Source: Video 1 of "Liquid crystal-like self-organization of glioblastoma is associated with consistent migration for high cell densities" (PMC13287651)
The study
The authors use live imaging of human glioblastoma cells (lines LN229 and U138, patient-derived lines GBM4 and GBM10) to ask how cell density, cell division and density gradients affect migration.

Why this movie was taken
Cells were grown to confluence inside a ring for 24 h, then the ring was removed, leaving a free edge. By file order these are untreated GBM4 cells; another line, or the mitomycin C-treated (division-blocked) LN229 of Video 5, cannot be excluded. Single panel, phase contrast, no fluorescent marker. In this assay images were taken every 5 min for 60 h; the file has 255 frames, so the interval between movie frames is uncertain. No clock or scale bar is visible in the supplied frames.

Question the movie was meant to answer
What do the layer and its edge do after the ring is removed, and how are the cells arranged over time?

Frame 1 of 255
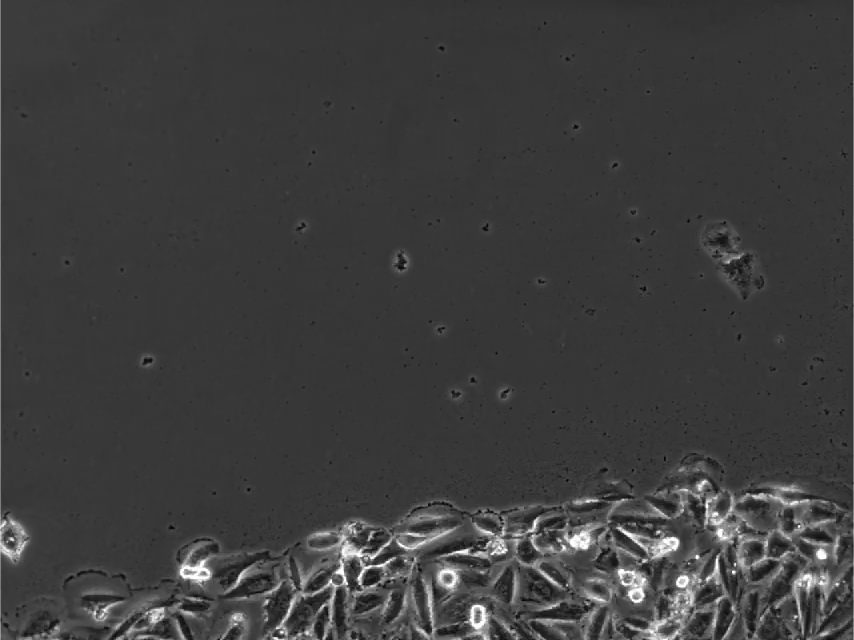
The system is a confluent sheet of human glioblastoma cells, of a line this movie does not identify, that has just lost the ring confining it. Glioma cells typically crawl by polymerising actin into a flat lamellipodium at the front, gripping the substrate through integrin adhesions and pulling up the rear with myosin. In a crowd, neighbours block protrusion, and elongated cells tend to pack side by side like the rods of a liquid crystal. Removing the barrier opens space on one side only, so the experiment asks how the resulting density gradient steers migration and whether cell alignment survives as the layer spreads.

At this point the layer still holds close to the ring's outline, but its front row is already responding: several edge cells have spread broad, thin, fan-shaped lamellipodia onto the bare substrate, while others still lie stretched along the boundary, perhaps an imprint of the barrier. Behind them, tightly packed spindle and polygonal cells form small parallel groups whose directions differ, so order appears local rather than sheet-wide. Bright, rounded cells among them could be dividing, dying or loosely attached; one frame cannot distinguish these. Only a few isolated cells occupy the open area, so later colonisation should come mainly from the sheet.

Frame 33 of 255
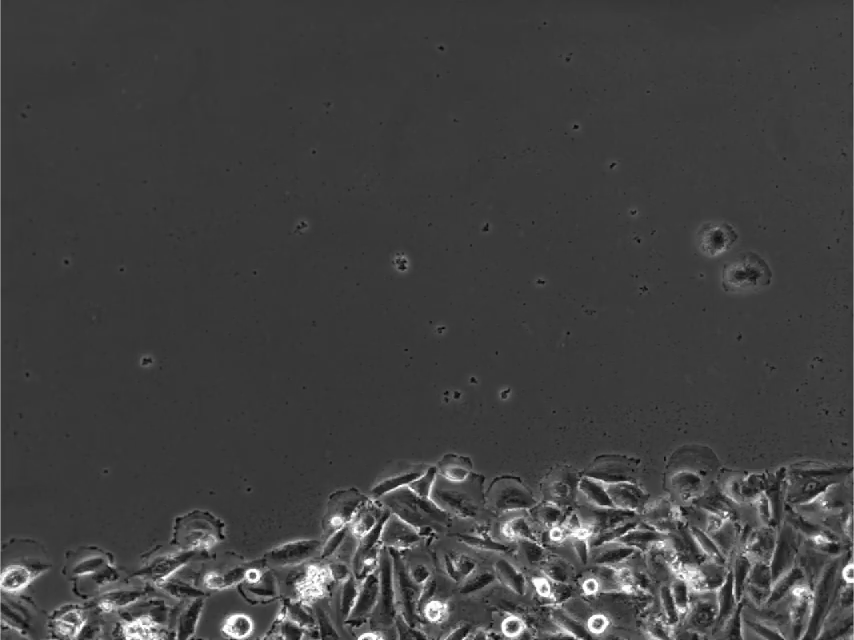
The front cells are turning the released boundary into a migrating edge. Near its middle, cells that lay stretched along the former barrier reorient, push outward and exchange neighbours, advancing the margin by somewhat less than a cell length; the right side gains much less. The once fairly straight edge is now scalloped, with separate fan-shaped lamellipodia facing bare substrate, so cells advance somewhat individually while remaining mostly connected to the sheet. Contact behind them probably suppresses Rac-driven actin protrusion there, biasing it outward; crowding pressure could also contribute.

Division is already under way in the front row. At the left end, a cell with a broad lamellipodium retracts it, rounds up by frame 16 and stays spherical through 22; it splits at 23–24, and its daughters flatten side by side by 26–28. That order, sudden rounding, a wait, then a split and re-spreading, is what mitosis looks like in adherent cells, so some of the other rounded cells are probably dividing too.

The two isolated cells make a useful comparison: they separate, becoming rounder with thin lamellae around most of their margins, yet barely travel. Spreading without a clear front thus gives little displacement here, although these cells may simply be less motile. Behind the edge, spindle cells still form small parallel groups without a common direction.

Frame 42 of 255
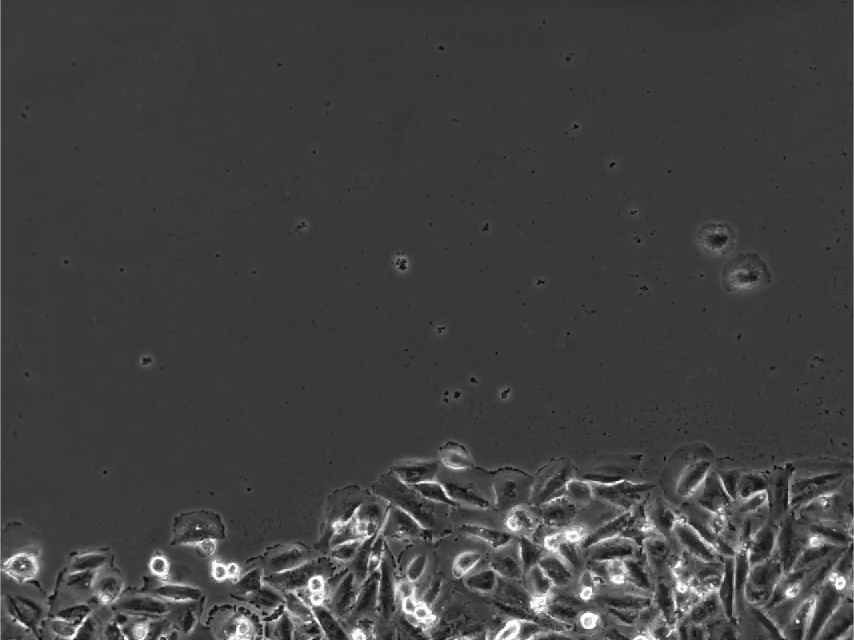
Division keeps adding cells while the margin barely moves. Behind the edge, a rounded cell becomes a tightly joined pair, and other close pairs appear near the front. This again fits mitosis, in which cells loosen their adhesions, round up under cortical tension and split by cytokinesis. Repeated divisions make the division-blocked version of the assay less likely. Another rounded cell turns lobed and then re-spreads a thin skirt, as cells often do on leaving mitosis, but the large blebbing clump that breaks up could be dying.

The front keeps its lamellipodia without matching advance. The foremost cell in the middle ruffles its edge in place, and a fan-shaped cell farther left holds its position as gaps open behind it. Its protrusion is probably balanced by retraction or a tethered rear. Spindle cells just behind still pivot and slide past one another, so local rearrangement outpaces net outward movement.

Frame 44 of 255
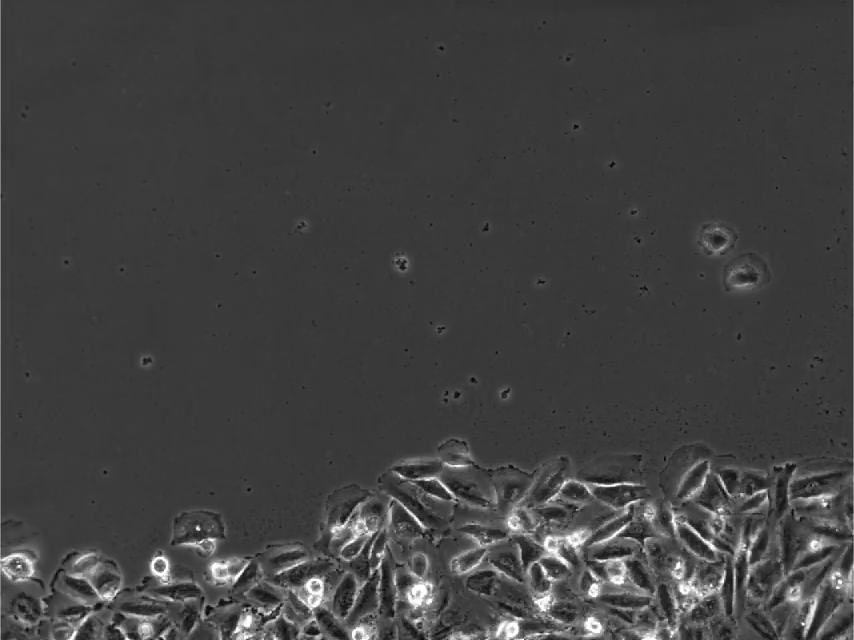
The sheet is remodelling cell by cell while its margin stays essentially in place, so shape change again outpaces net migration. The foremost cell keeps its ruffled lamellipodium, but its body flattens and its bright contour shifts to the rear, without its front gaining ground. Actin assembly there is probably matched by retrograde flow or retraction.

Behind the front, a plump oval cell stretches into a spindle within a frame or two, fitting restored adhesion and polarity, perhaps after mitosis. Near the left edge, one member of the joined rounded pair loses its compact outline and begins to spread, as daughters do when integrin adhesions re-form. Deep in the sheet, a bright elongated cell resolves into two rounded bodies, consistent with cytokinesis and further support for active division. Nearby, a broad scalloped lamella shrinks back, showing that protrusions can collapse quickly.

The isolated pair still does not travel.

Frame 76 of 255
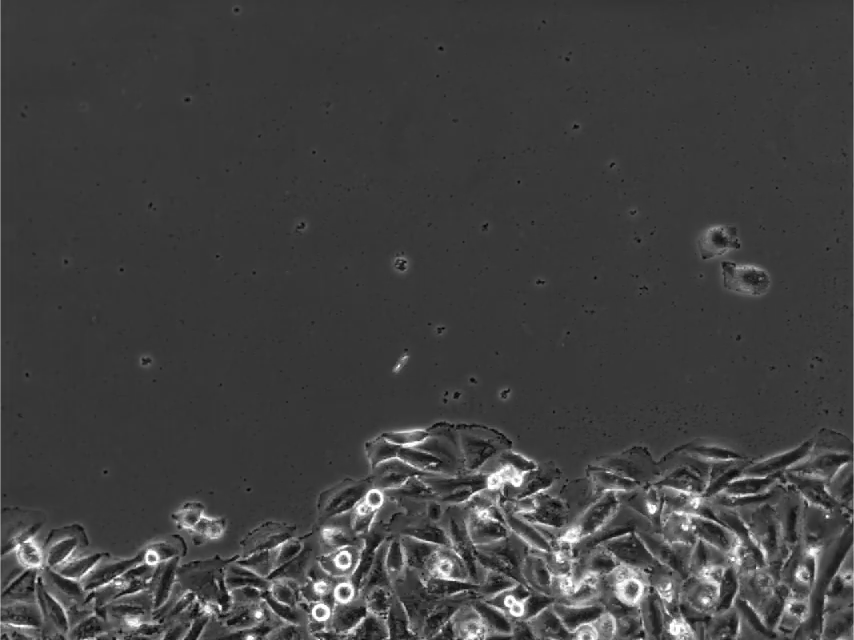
Division again takes front-row cells out of migration for a time. The fan-shaped cell left of the bulge loses its lamellipodium within a frame, rounds up by frame 64, splits in two around 69–71, and both daughters are already putting out thin skirts where the parent stood. Such complete sequences make the mitomycin C-treated version of the assay unlikely. Another front cell, on the right shoulder of the central bulge, rounds up and becomes a bright cluster, probably also dividing, as a notch opens in the margin there. Several more cells round up behind the bulge's left flank.

The bulge advances slightly, mostly because neighbours with broad lamellae catch up with the foremost cell, which flattens into a spindle along the margin. To the right, where steep or oblique cells stood, several spindles now lie nearly parallel to the edge. A free boundary may align them, as walls align liquid crystal rods, perhaps through tension along the edge.

The isolated pair becomes more angular, yet still barely travels, so asymmetry alone is not producing persistent migration.

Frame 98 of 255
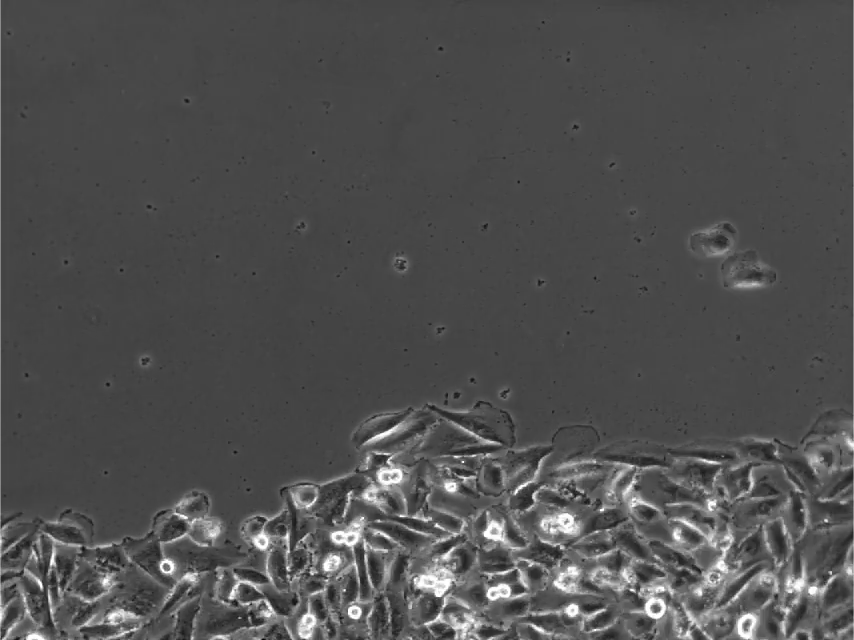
Dividing cells are rejoining the sheet, and their return fills in the front more than it carries it outward. The bright cluster on the bulge's right shoulder flattens into small polygonal cells, supporting the earlier reading of division, and the notch there closes. Just behind the bulge, another cell rounds up and becomes a tight pair. A cell on the left flank does the same at the margin, and the daughters have begun to lose their compact outline. Mitosis thus seems to interrupt traction only briefly.

The bulge gains only a little ground while its leading cells reorganise into oblique spindles with lamellae along their flanks. To their right, spindles now form a longer, nearly continuous row parallel to the edge, strengthening the idea that the boundary aligns cells. That orientation may limit advance, since protrusion along the long axis would drive sliding along the margin. One broad lamellipodium does push out quickly from this row.

The lower isolated cell becomes fan-shaped with a straight rear, yet still barely travels.

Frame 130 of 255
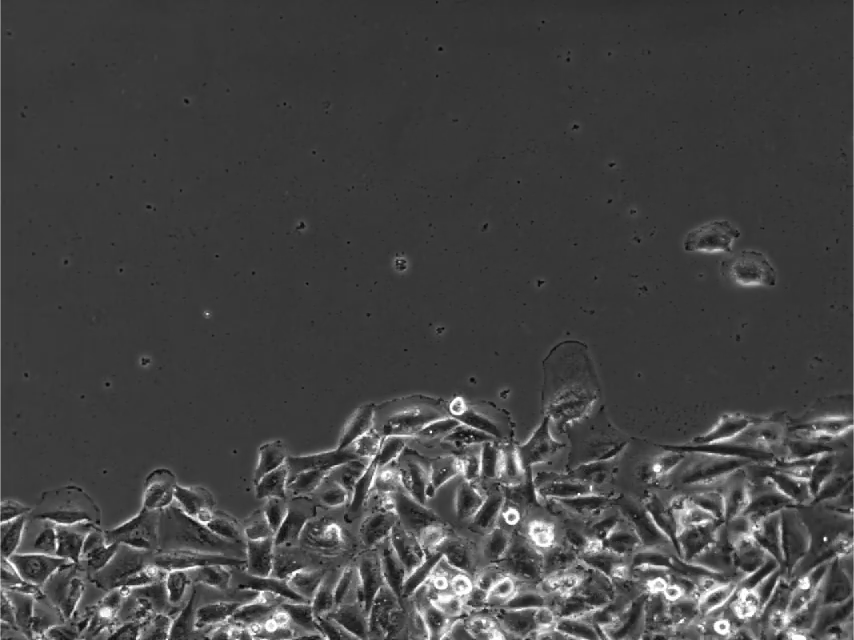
A leader-like cell is now breaking out of the tangential row. The broad lamellipodium seen earlier keeps extending at a fairly steady pace, and the cell body, first lying obliquely behind it, turns and follows it onto bare substrate. Unlike the ruffling fronts that stalled, this protrusion converts into travel, probably because its adhesions hold while myosin pulls the body forward.

The leader stays joined to the sheet by narrow necks. Cells behind it stretch toward it, and several short spindles nearby now stand nearly perpendicular to the margin, while the edge on its far side is drawn into a concave arc. Traction passed through cell contacts could align followers this way, although they may simply be entering freed space. Boundary alignment is thus reversible locally; thin spindles still line the edge farther along.

On the bulge, a front cell retracts, rounds up and stays compact without visibly splitting, so delayed mitosis or death both remain possible. The isolated cells swap shapes, the upper becoming fan-like and the lower rounder, but barely travel.

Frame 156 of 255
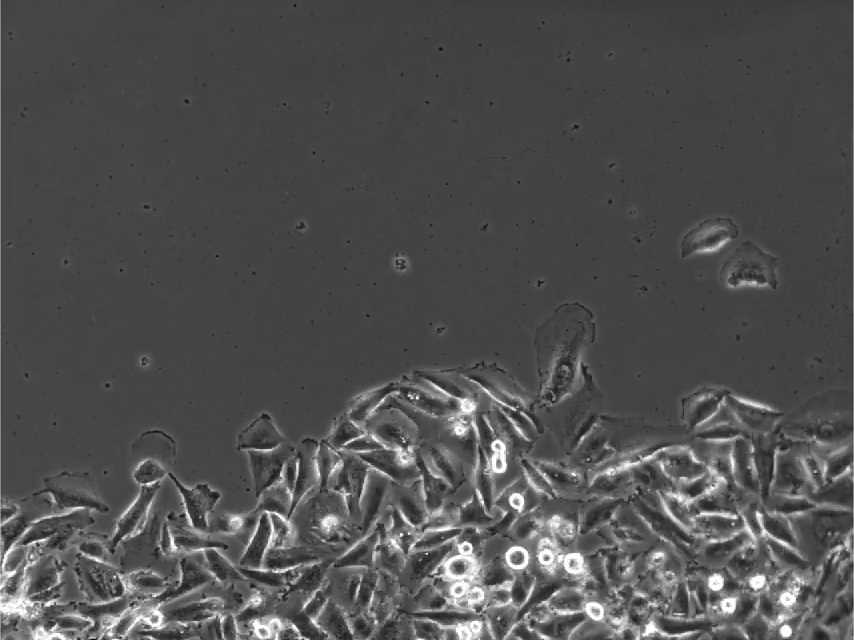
The leader is turning from a joined finger into a nearly separate migrant. Its lamellipodium extends fastest early, then slows and bends sideways while the body elongates and catches up. The narrow neck to its left-hand neighbour breaks early and that neighbour withdraws, so the contact probably failed under traction. A thin, spreading cell still touches its rear, so following is only partial.

Escape is no longer unique. On the left, a fan-shaped cell pushes outward, trailing to an elongated cell behind, and several spindles nearby stand steeply to the margin. The central bulge also advances, but its spindles curve with its outline, especially on the right flank, supporting boundary alignment that outward-moving cells locally override.

Behind that flank, a cell rounds up and splits into a tight pair, so division continues. The bulge's compact cell instead shrinks and becomes irregular without visible daughters, now favouring death. The isolated pair reshapes but barely travels.

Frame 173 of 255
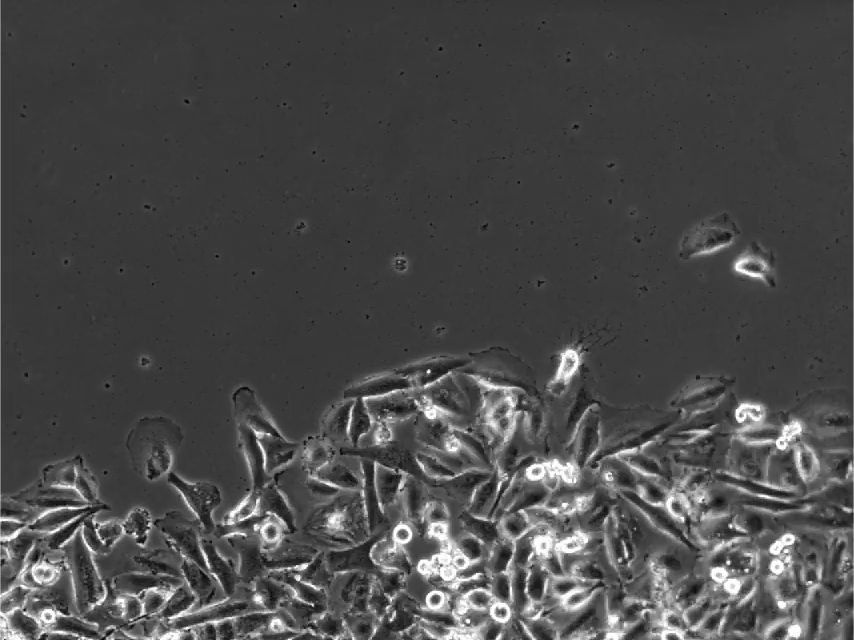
The breakout leader abruptly loses its grip, so its escape is interrupted just after it had steered sideways. It keeps a broad lamellipodium through about frame 168, then within a few frames contracts into a bright, narrow body, leaving branched retraction fibres where the lamella had adhered. Mitotic entry could do this, as in earlier front cells, but it is not yet spherical; contractile collapse or death remains possible. The lower isolated cell contracts similarly.

A burst of division runs through the front. On the left, the fan-shaped cell's elongated follower rounds up by 160 and splits by 162, and the fan stays joined to another neighbour while barely advancing. A nearby margin cell divides and its daughters are already spreading. Two cells near the right edge round up and become pairs or lobed clusters. Division can therefore remove a follower from a leader–follower chain, though this is one case and the main leader collapses with its followers still spread.

The bulge's crown creeps outward with its spindles lying more tangentially, while a finger to its left elongates outward, so alignment and escape still coexist.

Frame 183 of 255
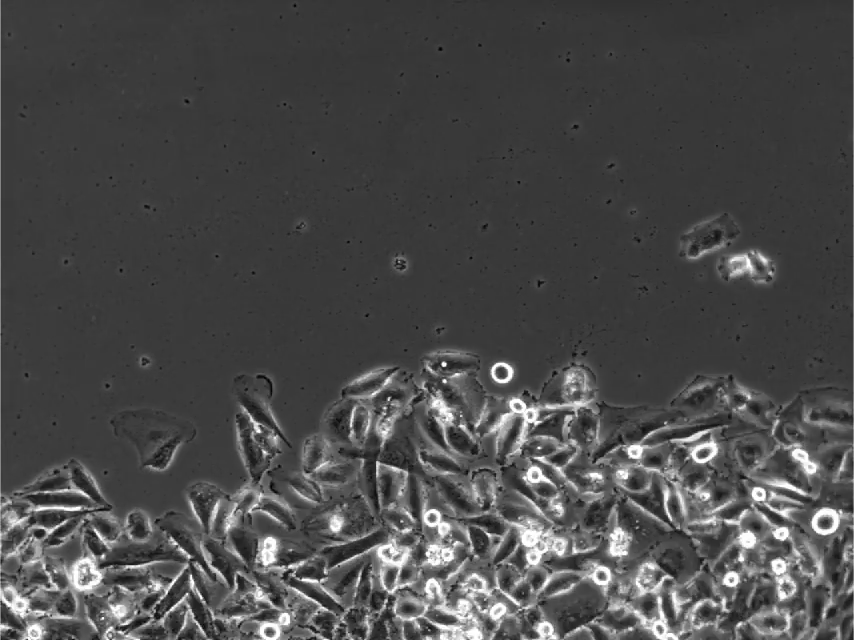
The leader's collapse proves reversible: it stays contracted briefly, then flattens and re-spreads a nearly circular lamella as a single cell. No division or sustained death is visible, so a transient loss of adhesion or a contractile pulse fits better. Its retraction fibres remain ahead of it, and it has regained spreading but not a clear front, so its advance has not resumed.

The lower isolated cell instead completes mitosis, rounding up, splitting into two lobes and re-spreading. Cells thus divide without the sheet around them. On the left, the fan-shaped cell's rear tether breaks and it broadens into a detached migrant, while its former neighbour stays with the sheet. Release gives little immediate travel, so the tether was not its only limit.

At the bulge's crown, the broad edge cell rounds up, probably for mitosis, and the tangential row opens into separate cells. Boundary alignment there depends on cells staying spread and in contact. To the right, another rounded cell becomes a pair.

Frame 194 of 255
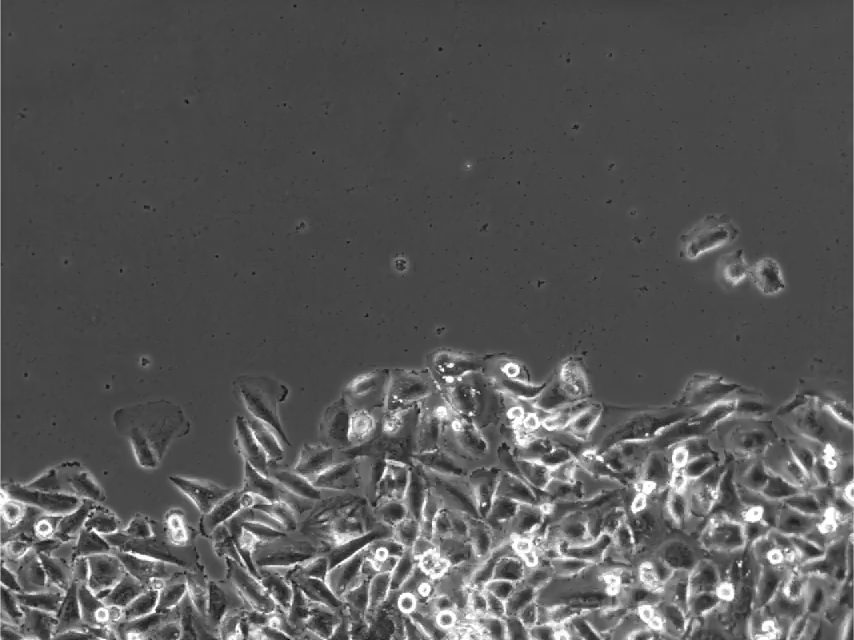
Division dominates this interval while net advance nearly stops, but the new daughters stay crowded in place and do not push the margin outward. The rounded cell at the bulge's crown becomes lobed and re-spreads a lamella, with one small body still rounded on it, so mitosis is likely but the second daughter's fate is unclear. A cell at the left margin rounds up, stays round for a few frames, then becomes a pair, and a cell behind the right edge follows the same order.

The former leader's recovery fades. Its circular lamella narrows and its body holds position with a tail toward the sheet, so spreading has not rebuilt persistent polarity. The detached left fan now has a broad front and a narrow rear yet hardly travels, so a front–rear shape is not sufficient either, perhaps because its rear adhesions hold.

On the right, spindles still lie along the edge and front cells flatten parallel to it, so boundary alignment survives there. The isolated daughters move slightly apart, one spreading first.

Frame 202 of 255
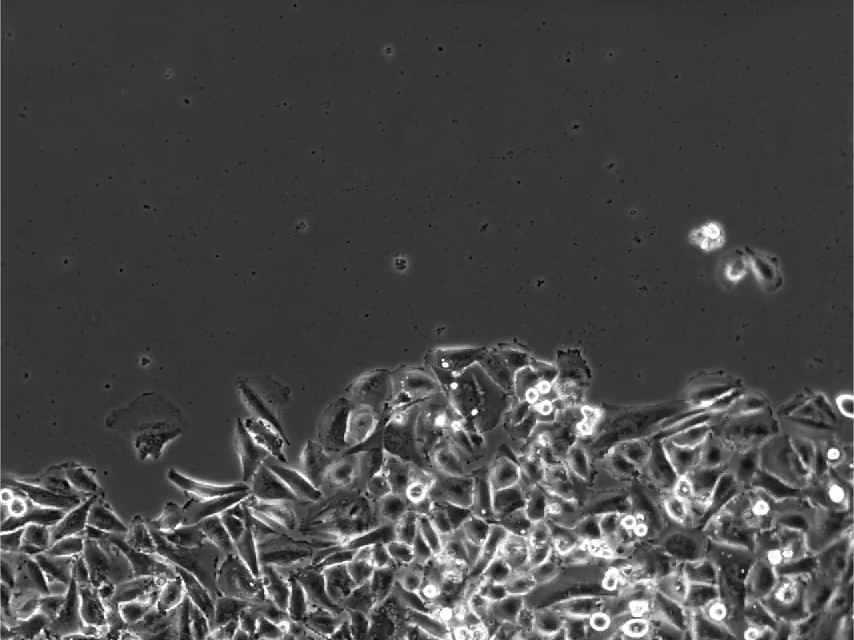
Cells at the edge and outside the sheet enter mitosis almost together, while earlier daughters return to the front. A spread cell on the bulge's right flank and the upper isolated cell both round up within two or three frames, stay compact for several more, then become lobed. Fast rounding, a pause and sudden lobing fit a metaphase wait followed by cytokinesis with cortical blebbing. If the file spans 60 h, rounding to lobing takes roughly 1–2 h, plausible for mitosis, but separate daughters are not yet clear, so death remains possible.

At the crown, the small rounded body flattens within three frames, so the second daughter probably survives, and neighbouring cells push ruffled lamellae outward. The tight cluster of rounded bodies just behind never spreads, making dead or loosely attached cells more likely than fresh daughters.

Where the former leader stalled, protrusion restarts: by 197 a ruffled lamella pushes out ahead of its granular body, and the margin there gains about a third of a cell length. The leader may be re-polarising, or a neighbour may be moving past it; the body itself hardly moves. The detached left fan shortens its rear but advances only slightly, so rear release also gives little travel. Spindles still line the right edge.

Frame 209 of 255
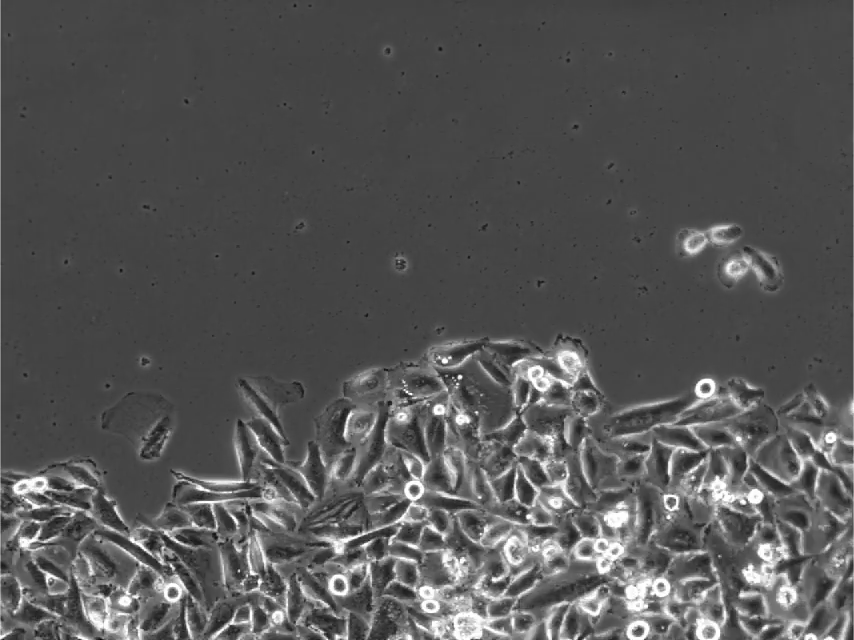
Both cells left unresolved in the last note complete division, which answers the question of death for them. The upper isolated cell's lobes separate into an elongated pair within two frames and then put out thin skirts, so both isolated cells have now divided away from the sheet; crowding is not needed for division here. On the bulge's right flank, the lobed cell resolves into two bodies by about frame 205, which flatten into the margin as adhesions probably re-form.

Rounding now reaches the tangential row. A broad edge cell there retracts its lamella, becomes spherical by frame 207 and stays so, probably in mitosis. The long spindles beneath it keep their orientation, so alignment locally survives the loss of one edge cell. Deeper in, another cell rounds and ends as a blebbing clump, with fate unclear.

The detached left fan keeps its broad lamella while its body swings obliquely at the rear, yet it scarcely travels. Internal repositioning without rear release would explain this. The margin gains almost nothing.

